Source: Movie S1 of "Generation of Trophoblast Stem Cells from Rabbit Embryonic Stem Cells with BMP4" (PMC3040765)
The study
The authors treat rabbit ES cells with BMP4, isolate epithelial-like cell clones from embryoid bodies by limiting dilution, and test whether these clones behave like trophoblast stem (TS) cells, including what they can differentiate into and which growth factor signals they depend on.

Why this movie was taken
It is part of the tests of what these candidate TS-like cells do in culture. Adherent cells are followed by time-lapse microscopy in a single grey-scale transmitted-light view that looks like phase contrast (the exact optics are not stated). No fluorescent marker or colour is described for this movie. The line is normally grown without feeder cells in medium with 15% serum; whether a drug (dibutyryl cAMP, used in related tests) was added here is not stated. The file has 264 frames of 520 by 512 pixels; frame interval, total duration and scale are not given, and no clock or scale bar is visible in the first and last frames.

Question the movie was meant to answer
How do the adherent cells behave over time, alone and in relation to their neighbours, and does the number of nuclei per cell change, and if so how?

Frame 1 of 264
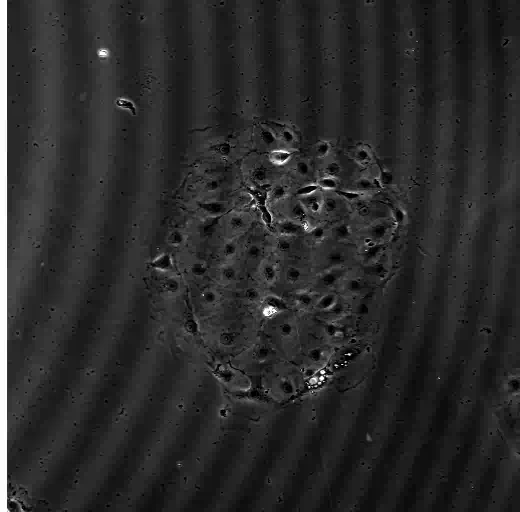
These epithelial-like cells from rabbit ES cells are growing as a single island, a flat sheet whose members hold together and spread thinly over the dish. Epithelial sheets generally cohere through cadherin junctions, while actin-driven lamellipodia at free edges pull them outward. If the cells are trophoblast-like, they should be able either to keep dividing or to differentiate. In the placenta of many mammals, including rabbit, trophoblast cells form multinucleated syncytium by fusing; nuclei can also multiply in one cell when mitosis finishes without cytokinesis. Only following cells over time can tell these routes apart.

At the start, the colony holds roughly fifty or more visible nuclei, mostly well spaced, each surrounded by broad, thin cytoplasm, so most cells are well spread. Thin, ragged margins extend beyond the outermost nuclei, suggesting spreading edges. A few narrow, thicker cells, bright-edged in phase, are wedged among the flat ones; they may be contracted, less adherent or squeezed by neighbours. One marginal cell is packed with refractile droplets or vacuoles, perhaps lipid or a sign of stress. Two nuclei lie close together at one edge of the colony, but cell borders are too faint to say whether they share a cytoplasm, so multinucleation cannot yet be judged. Bare substrate surrounds the island, leaving it room to expand.

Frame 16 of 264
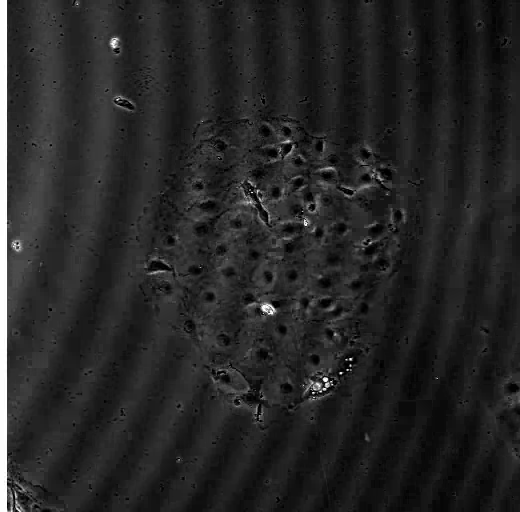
The colony is still proliferating, and at least one division appears to end in two separate cells. The bright, rounded cell near the upper margin was probably in mitosis: its body elongates, then resolves into two neighbouring dark bodies with their own bright edges, which dim as they flatten back into the sheet. Rounding comes from cortical actomyosin tension and loosened adhesion, and respreading follows as adhesions rebuild. So this cell was more likely dividing than simply squeezed, as the first note allowed, and it did not obviously become binucleate, though a thin bridge could go unseen.

One of the narrow, bright-edged cells deeper in also rounds out and then flattens, perhaps a daughter respreading after an earlier division. The branched dark cell pulls in its side processes and becomes a smooth spindle, while a small, slender cell or fragment seems to travel across the sheet toward the opposite margin. The colony's outline barely grows, and no fusion is evident.

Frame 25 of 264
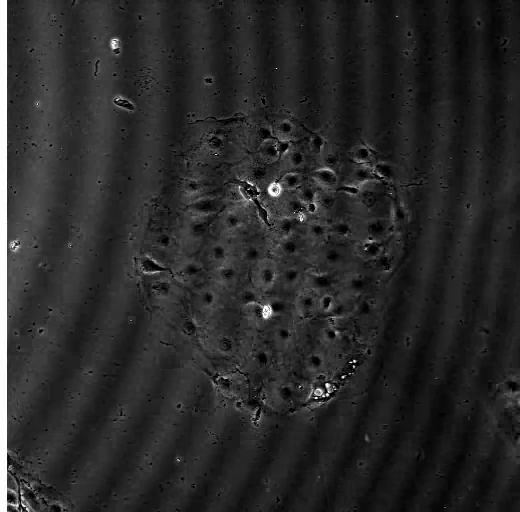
Another cell in the sheet is probably entering mitosis, so the colony is still proliferating. Beside the dark spindle cell, a flat cell pulls in its thin cytoplasm within about one frame, first becoming a bright-rimmed oval and then a compact sphere. Mitotic cells typically round this way as focal adhesions loosen and cortical actomyosin and internal pressure stiffen the cell. Early apoptosis can look similar, but the smooth outline without blebs favours mitosis. No cleavage furrow is visible yet, so one daughter nucleus or two per cell remains undecided.

The bright, granular body in the lower half of the sheet behaves differently: it turns slightly but neither divides nor respreads, so it is probably a dead cell or remnant lying on the sheet. The dark wedge-shaped cell at the margin pushes a broad front outward while its tail stays against the colony, suggesting active protrusion. In the vacuolated cell, droplets look fewer, perhaps through merging. Nowhere is fusion evident.

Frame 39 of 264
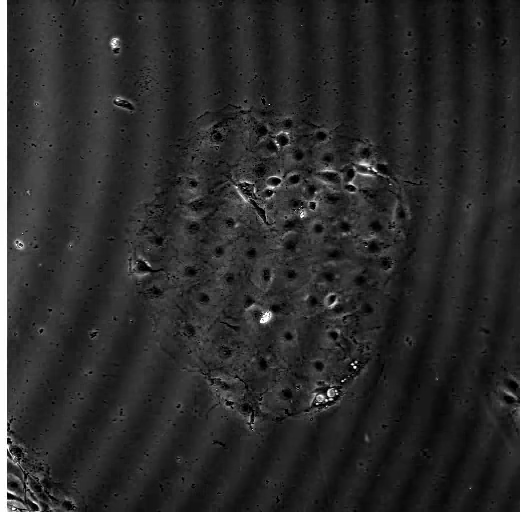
The rounded cell beside the dark spindle completes a division, and both daughters rejoin the sheet as neighbours. It stays spherical through roughly frame 30, then elongates and splits within a few frames. This supports mitosis over apoptosis: a long hold is expected while chromosomes align, whereas anaphase and actomyosin-ring cleavage are quick. By frame 39 the two daughters are smaller, dark bodies with dimming rims and a visible gap between them, so they are readhering. Each appears to carry its own nucleus, so this division adds a cell rather than making one binucleate, although a thin midbody bridge could persist unseen.

Near the upper margin, narrow cells shift and contract into brighter, thicker shapes; whether one also divides there is unclear. The wedge-shaped cell has moved its body outward behind its broad front, consistent with protrusion followed by rear retraction. The vacuolated cell now holds fewer, larger droplets, strengthening the case for merging. No fusion is evident.

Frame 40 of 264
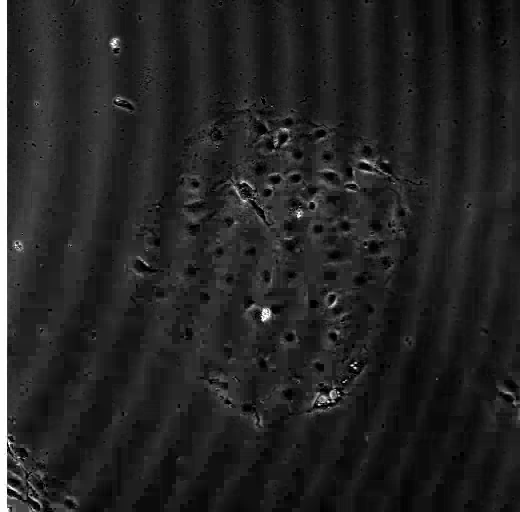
The colony changes little in this single-frame step. Its nuclei keep nearly the same positions and spacing, so the cells are still holding together as a sheet, with no clear new division or fusion. The thin cytoplasm and margins seem to vanish between nuclei, but heavy image compression in this frame erases faint texture, so this is not evidence of retraction, or of borders dissolving as they would in a syncytium.

The two recent daughters beside the dark spindle stay separate, each with its own dark nuclear region, and their bright rims fade further. This fits continued flattening as they rebuild adhesions, although compression may exaggerate the fading. The bright-edged cell near the upper margin looks more elongated, perhaps from contraction or shape change before division; one frame cannot decide. The wedge-shaped cell's broad front is less distinct, but whether it has pulled in its lamellipodium is equally uncertain.

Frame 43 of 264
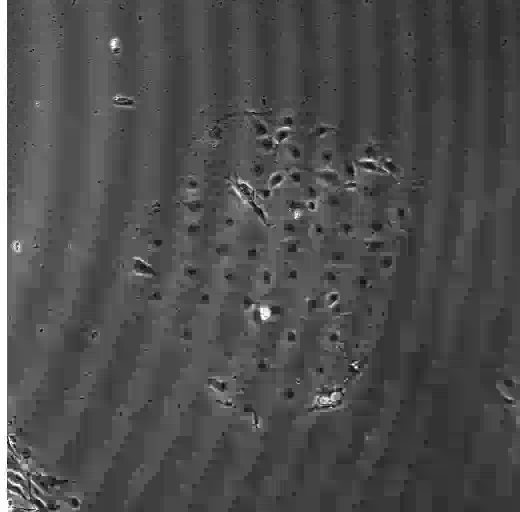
The cells hold together as a sheet and keep reshaping individually, with no clear division or fusion. Fine cytoplasmic texture and the ragged margins return by frame 42 with the nuclei in place, which confirms that the sheet did not retract at frame 40. Several cells then change shape together at frame 43, just as illumination jumps and texture is lost again. The file shows each recorded image for three frames, so this is one ordinary sampling step and not a burst of coordinated movement.

In that step, one of the two recent daughters beside the dark spindle becomes a tilted, brighter-edged oval, while its sister and the other neighbouring nuclei stay separate. It is probably contracting as it rebuilds adhesions; a second mitotic rounding so soon would be unlikely. The wedge-shaped cell looks more compact and its thin tail toward the colony looks shorter, but lost texture could cause this without any rear retraction. The solitary slender cell outside the colony keeps its place and orientation, so it gives no sign of crawling. Shared cytoplasm cannot be judged here, because faint borders are erased.

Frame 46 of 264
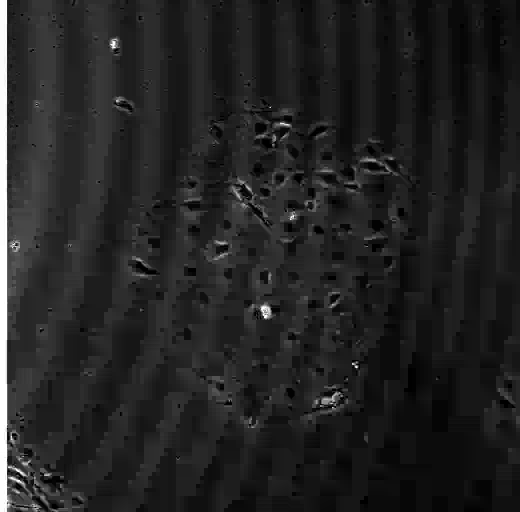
The sheet stays cohesive while single cells contract or relax, and no completed division or fusion is evident. Frames 43 to 45 repeat one recorded image and frame 46 is the next, so the changes seen together at 46 belong to one sampling interval.

In it, a flat cell below the dark spindle suddenly draws in its thin cytoplasm and gains bright, angular edges around one dark nucleus, with a thin tail still reaching outward. Entry into mitosis would do this: adhesions shrink, the margin pulls back, and retraction fibres can keep the cell tethered, so it need not become a free sphere. Actomyosin contraction without mitosis is the alternative, and only the number of nuclei it leaves behind can decide. The tilted oval beside the spindle flattens again with no extra nucleus nearby, so a passing contraction fits it better than mitosis. One elongated cell at the upper margin extends a thin process outward.

The wedge-shaped cell's tail and ruffled front are visible at frames 44–45, so it was not retracting its rear. Lost texture at frame 46 hides cell borders, leaving shared cytoplasm unjudged.

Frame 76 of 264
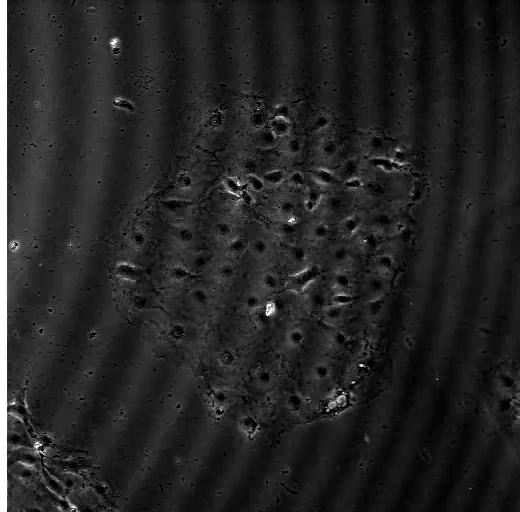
The colony spreads as a coherent sheet and is clearly dividing, often without its cells rounding into spheres. The flat cell that drew in at frame 46 becomes a bright, narrow strip with a small knob at one end at frame 51, and by 54 two nuclei stand where there was one. They drift apart, almost doubling their spacing by 76, so this was mitosis and not a passing contraction.

A long cell along the margin opposite the wedge-shaped cell does the same. It draws into a strip from frame 49, pinches near its middle at about 60, and gives two elongated bodies by 63 that flatten into separate marginal cells, each with its own nucleus. Cells that stay anchored at their ends probably cannot round fully, so they divide as strips: mitotic cells elsewhere keep hold of the substrate through retraction fibres (PMC9106588).

Nearer the sheet's middle, another cell loses its sharply outlined nucleus and draws in at 73–76, a likely new mitosis. The dark spindle shortens its tail into a compact, branched form. Thin cytoplasm extends beyond the wedge-shaped cell and upper-margin nuclei, consistent with lamellipodial spreading. No fusion is evident.

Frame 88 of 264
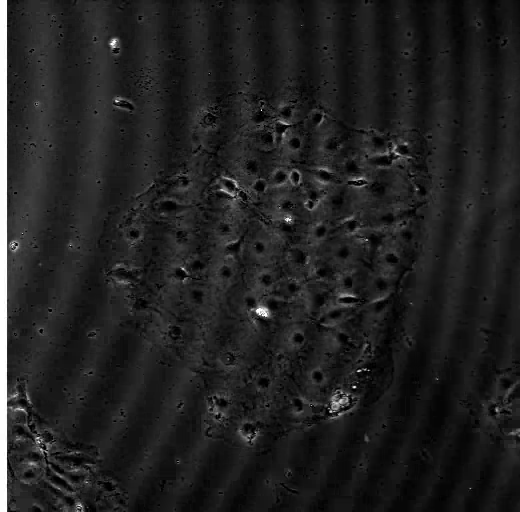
The colony continues dividing and reshaping as a coherent sheet, and the cell that drew in near the middle at frame 76 has completed a division. It is a bright, elongated strip through frame 78; by 81 the strip has flattened and two nuclei lie near the ends of its former long axis. They keep moving apart, their spacing growing by about half by frame 88. Separating nuclei suit two daughters crawling away from each other better than two nuclei held in one cell, although faint borders hide the new junction.

A neighbour of the dark spindle gradually gains a bright oval rim by frames 86–88, perhaps early mitotic rounding or simple contraction. Near the upper margin, the bright-rimmed rounded cell becomes angular and branched without obviously splitting, which favours contraction or partial respreading over division. Margins advance slightly, and a neighbouring colony also spreads toward this one.

The vacuolated cell now shows a broader cluster of many droplets, so the earlier idea of steady merging into fewer, larger ones is weakened. No fusion is evident.

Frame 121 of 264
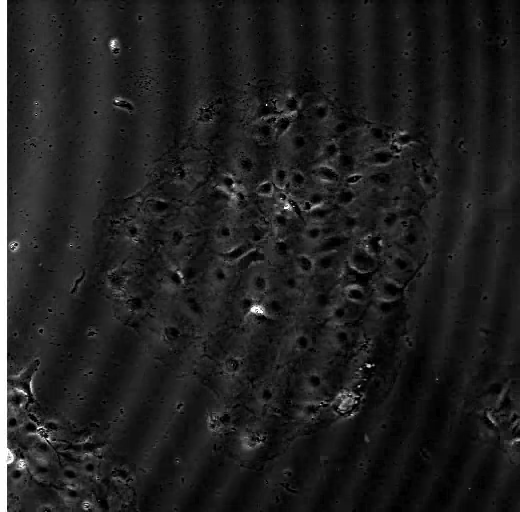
The colony keeps proliferating, and one mitosis ends differently from the rest. In the half opposite the wedge-shaped cell, a flat cell draws in to a bright-rimmed oval by frame 99 and becomes two bodies by 102–105, which flatten and move apart. A central cell also turns dark and angular at 93–96 and gives two separating daughters by 102. Midway between the dark spindle and the bright granular body, a third cell loses its nuclear outline at 114, contracts to a triangle at 117, and has split into two dark bodies by 120.

The exception is a flat cell between the wedge-shaped cell and the granular body. Its single nucleus becomes patchy at about frame 93 and forms a dark plate in still-spread cytoplasm at 96; two small nuclei appear by 99–102. Instead of separating, they close up and touch by 108–114, with no edge visible between them. Nuclear division without cytokinesis is the likeliest reading, making this the best candidate so far for a binucleate cell. Tightly apposed sisters with a hidden border remain possible.

The oval cell near the dark spindle never splits, so early mitosis there now looks unlikely. By frame 121 several cells in the crowded half are rounder, with dark clefts beside them, while margins advance slightly. No fusion of separate cells is evident.

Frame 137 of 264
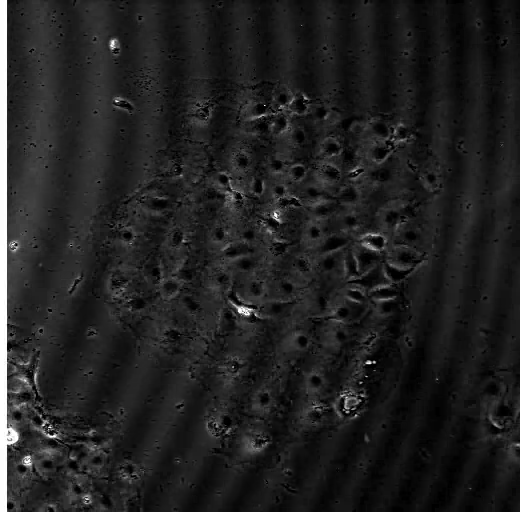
Divisions continue across the sheet while the crowded half stays under tension. Near the wedge-shaped cell, a cell draws into a star by frame 132; by 135–137 two nuclei lie apart where there was one, so the star was a dividing cell still tethered at its corners. At the upper margin, a cell becomes a bright strip by 129, splits into two arms by 132, and leaves two nuclei in separate bodies by 137. A cell beside the bright granular body also turns into a dark star at 129 and becomes two bodies by 135, probably another division. It appears to drag the granular body, which must therefore be attached to the sheet. The two central bodies that had split by frame 120 flatten beside separate nuclei, as respreading daughters should.

In the crowded half, the dark clefts seen at frame 121 persist from 124 onward, and the cells around them become angular and bright-edged, meeting at pointed corners. So they are not a compression artefact. Actomyosin pull on cells still joined at their tips probably explains this, though the clefts could be gaps or thick cell bodies.

The margin facing the neighbouring colony creeps outward. No fusion is evident. The flat cell that gained a second nucleus keeps both in contact, still a binucleate candidate.

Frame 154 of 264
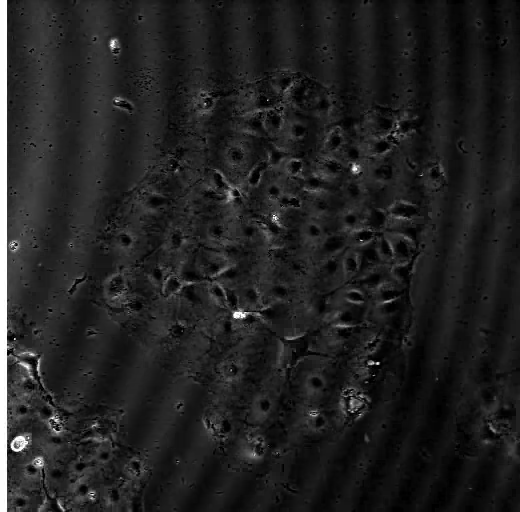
Cells divide in several places while staying tied to their neighbours, so much of the bright-edged contraction is mitotic. In the crowded half, a cell draws into a bright strip at frames 143–145 and gives two separate nuclei by 150, which drift apart; a second cell beside it probably divides over the same frames. Above the bright granular body, a spread cell pulls in around a patchy nucleus at 141 and has split by 144, leaving bright spindles and thin processes that persist to 154. Thin processes between such cells are probably retraction fibres and surviving junctions under tension.

Below the sheet's middle, a spread cell loses its sharp nuclear outline by frame 153 and collapses into a branched star at 154, leaving arched edges on its neighbours. The nuclear change suggests mitotic entry, though no second nucleus is visible yet.

The clefts in the crowded half give way to closely packed, bright-edged ovals, so some were probably thick cell bodies and not gaps. A nearby slender cell turns bright and granular at 148, then becomes a compact refractile sphere, so it has probably died. The upper margin advances, whereas the margin beside the crowded cells draws in slightly. No fusion is evident.

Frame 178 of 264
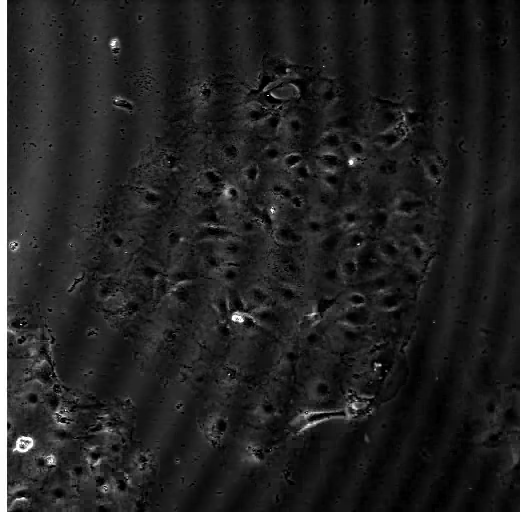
The branched star below the middle proves to be a dividing cell. Two dark bodies lie apart by frame 159, and the cytoplasm flattens around two nuclei by about 162 that then drift apart. Its bright arched edges, and a lens of smooth, bright-rimmed area beside it at 159, are probably neighbours and thin gaps stretched as it pulled in. In the upper part of the sheet, near the refractile dying cell, another cell narrows to a dark strip at 159–162 and is two bodies by 165–168, with nuclei moving apart by 178.

In the crowded half, angular cells soften into more evenly spaced ovals, and the margin there creeps outward again, suggesting that tension eases as lamellipodia extend.

New contractions start. A spread cell beside the vacuolated cell draws into a long, bright-edged strip between frames 175 and 178, as other cells did before dividing. At the upper margin, a bright-rimmed lens appears from frame 174 beside a dark, pulled-in nucleus. The nucleus lies outside the lens, so the lens is probably a stretched opening or thin area rather than a rounded mitotic cell.

The neighbouring colony's refractile cell stays rounded and lobed without dividing, so it is probably dying. The margin facing that colony advances. The earlier binucleate candidate still shows two nuclei, or one lobed body. No fusion is evident.

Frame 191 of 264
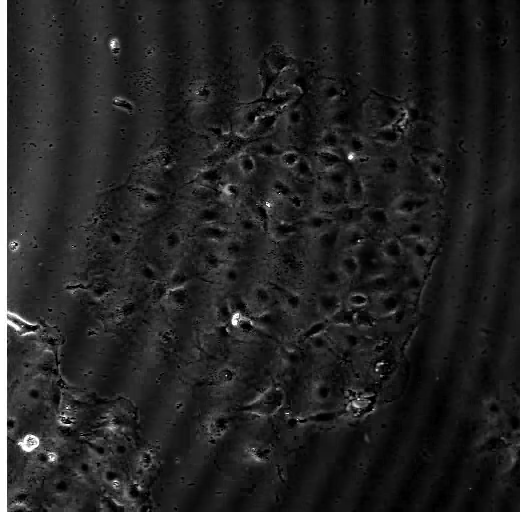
Several cells complete or enter mitosis, and the strip beside the vacuolated cell turns out to be one of them. A second body pinches off at its far end by frames 183–186, and the remaining strip thins while each part keeps its own dark nucleus. Between the granular body and the crowded half, a dark star at 180 becomes two bodies by 183, one a bright spindle, whose nuclei move slightly apart by 191. Beyond it, another cell draws into a strip by 189, so the two line up end to end in an arc.

Above the dark spindle, a broad flat cell with a large, granular-ringed nucleus enters what is probably mitosis. The nuclear outline fades at frame 183, and dark, patchy material lies in the still-flat cell at 186–191 while thin strands stretch across the sheet around it. That flat form resembles the earlier cell whose two nuclei stayed together, so its outcome matters. Near the lower margin, a spread cell also draws into a star by 189–191.

The lens at the upper margin loses its smooth rim from about 185 without a split, while the cell above pushes outward; this looks like contraction only. In the neighbouring colony an edge cell becomes a bright strip by 187. No fusion is evident.

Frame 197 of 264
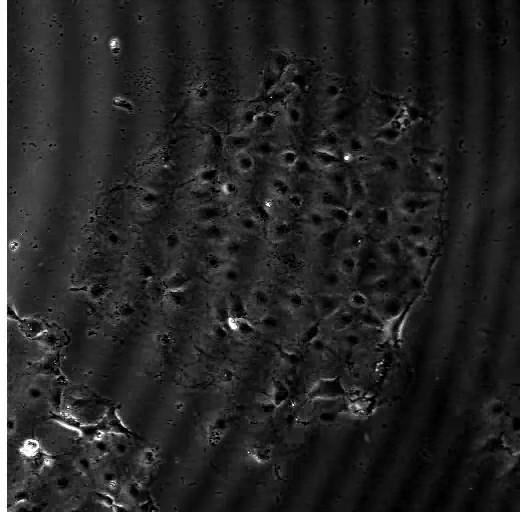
The broad flat cell above the dark spindle has divided its nucleus: by frame 195 two dark bodies face each other across a bright line, each in thin, spread cytoplasm. Whether the cleft between them will become a lasting border is undecided. At the end of the arc near the crowded half, the strip is crossed by a bright line at 192 and shows two nuclei by 195, an ordinary division. The star near the lower margin separates into two dark bodies by 195, probably another division.

At the margin beside the crowded half, a cell pulls in from frame 193 and forms a thick, bright, arched strip by 196, leaving the border concave. Earlier marginal and internal cells drew into strips like this as they divided, so mitosis is likely, but no second body is visible yet. Contraction between two firm attachments would look the same. Beside the vacuolated cell, a dark quadrilateral with inward-curved sides forms around what was a single nucleus, another cell pulling in while tethered at its corners. The file repeats each recorded image, so these steps are less abrupt than they look.

In the neighbouring colony, a cell behind the front becomes a bright strip at 193 and a branched network at 196 as part of the lamella pulls back. The upper-margin cluster relaxes. No fusion is evident.

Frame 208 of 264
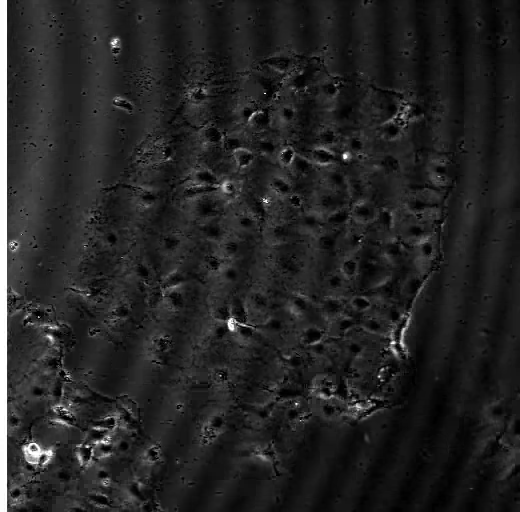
A textbook rounding mitosis settles the dark quadrilateral beside the vacuolated cell: it was a tethered cell entering division. It becomes a bright-edged rod by frame 199–201, a compact, brilliant rounded body by 203–204, and two dark nuclei side by side by 207–208, as expected when corner attachments release, the cell rounds, and daughters readhere.

Above the dark spindle, the two products of the flat cell's nuclear division spread side by side. A small bright spot sits between their nuclei from frame 201, perhaps a midbody or a narrow remaining bridge, and the nuclei hold a nearly constant spacing. By contrast, the two daughters in the arc beside the crowded half move steadily apart. Persistent close spacing does not prove a shared cell, but cytokinesis may be stalled here.

The marginal cell beside the crowded half remains a bright, arched strip, and its border stays concave, so it has neither relaxed nor visibly split.

In the neighbouring colony, the branched network breaks into smaller bodies while thin cytoplasm refills the pulled-back lamella. Beside its refractile cell, a second bright body rounds up by frame 203, probably an adjacent contracting cell. No fusion of separate cells is evident.

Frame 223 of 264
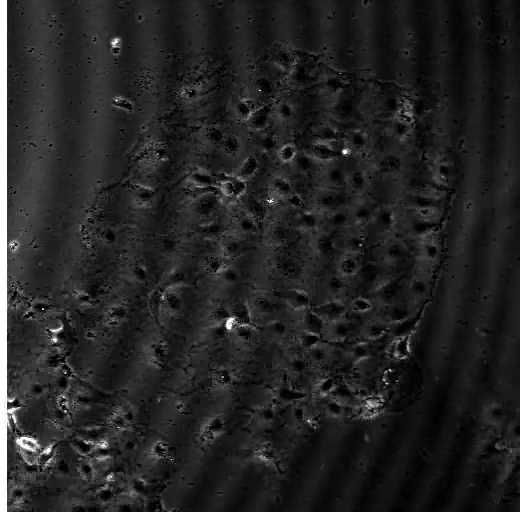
The marginal strip beside the crowded half ends as a division. Its bright arch becomes beaded at frame 210 and by 213 has split into a spindle-shaped upper body and a rounded lower one; both persist as neighbours to 223 while the border between them and the dish eases. From about 215 a thin, rounded veil spreads beyond the vacuolated cell, probably a lamellipodium, so that cell remains anchored and active despite its droplets. Near the granular body, a flat cell draws into a bright strip by 218–219 and shows two dark bodies at 221–223, probably daughters still joined by thin strands.

Above the dark spindle, the bright spot between the flat cell's two nuclei disappears by about 222. The nuclei remain about as close as before, each with its own outline, in cytoplasm with no visible line between them. Either the daughters have flattened their junction, or the cleft has regressed and left two nuclei in one cell. In human hepatocytes, late furrow regression is one route to binucleate cells (PMC11090133).

Around the dark spindle, several cells thicken at 221; one seems to enclose or adjoin two dark areas, which may be division, two abutting cells or a binucleate cell. The neighbouring colony's refractile cell elongates between bright strands after 218. No fusion is evident.

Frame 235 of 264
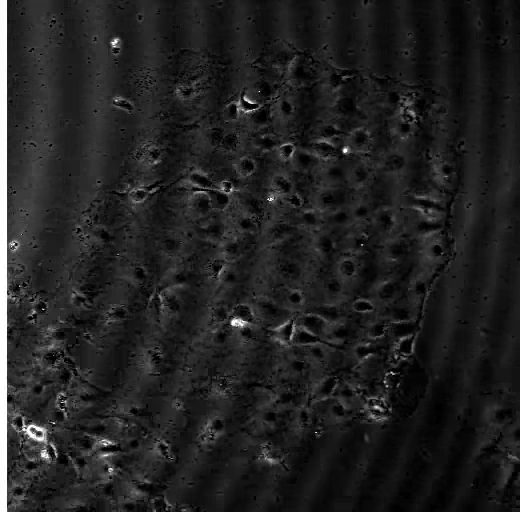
The two nuclei left by the flat cell's division above the dark spindle are moving toward each other. Their spacing falls by about a fifth between frames 222 and 235, and by 234 their outlines nearly touch. Daughters of the other divisions move apart as they spread, so this reversal is unusual. It favours two nuclei in one shared cytoplasm, probably after cytokinesis stalled or regressed, although one thin daughter sliding under the other could look similar.

Other mitoses run normally. The two bodies formed near the granular body at 221–223 flatten and drift apart, confirming division. Near the upper margin, a cell draws into a star at 231–234, an early step other dividing cells have shown. The rounded cell near the dark spindle becomes a bright, angular cluster by 227–229 and opens by 235 into a small round body, separate dark bodies and a long process; two abutting cells now seem likelier than one binucleate cell.

Near the margin to the left of the spindle, a cell narrows between long processes around a single nucleus, so it may only be contracting. In the neighbouring colony, an arched edge cell fans out by 229 and flattens by 235. Its refractile cell loses its bright strands, stays a compact oval and shows two dark spots, which could be vacuoles or nuclei. No fusion of separate cells is evident.

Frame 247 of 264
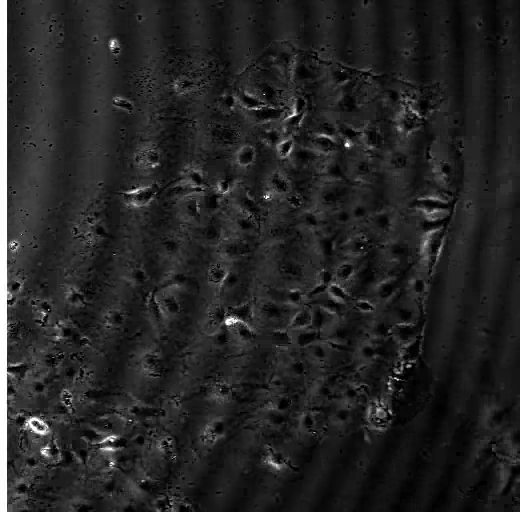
The two nuclei above the dark spindle now touch and share one granular halo, first overlapping at about frame 240 and remaining so at 247, with no border between them. That strengthens the case that one flat cell has become binucleate through nuclear division without lasting cytokinesis. Phase contrast cannot show the membrane, so closely overlapped sisters are not excluded.

Elsewhere, divisions give separate cells. The upper-margin star splits by 237 into a small body and a crescent-shaped neighbour, which move apart. Beside the refractile sphere in the upper part of the sheet, a cell's nucleus becomes a patchy plate at 240 and is two bodies by 243–246. Another cell at the upper margin loses its nuclear outline at 243 and draws into a thick, bright-edged oval at 246, probably entering mitosis; a cell above the granular body's sharp-cornered neighbours does likewise.

At the free edge beside the crowded half, a marginal cell with one nucleus draws into a thick, bright-edged strip at 247, pulling its bulge into a taut line. Earlier edge strips like this ended as divisions. Just above it, cells have been pinched between bright bands since about 239, so local contraction is also at work.

The smooth gap to the neighbouring colony fades as mottled, thin cytoplasm extends into it. The refractile cell remains a single oval. No fusion of separate cells is evident.

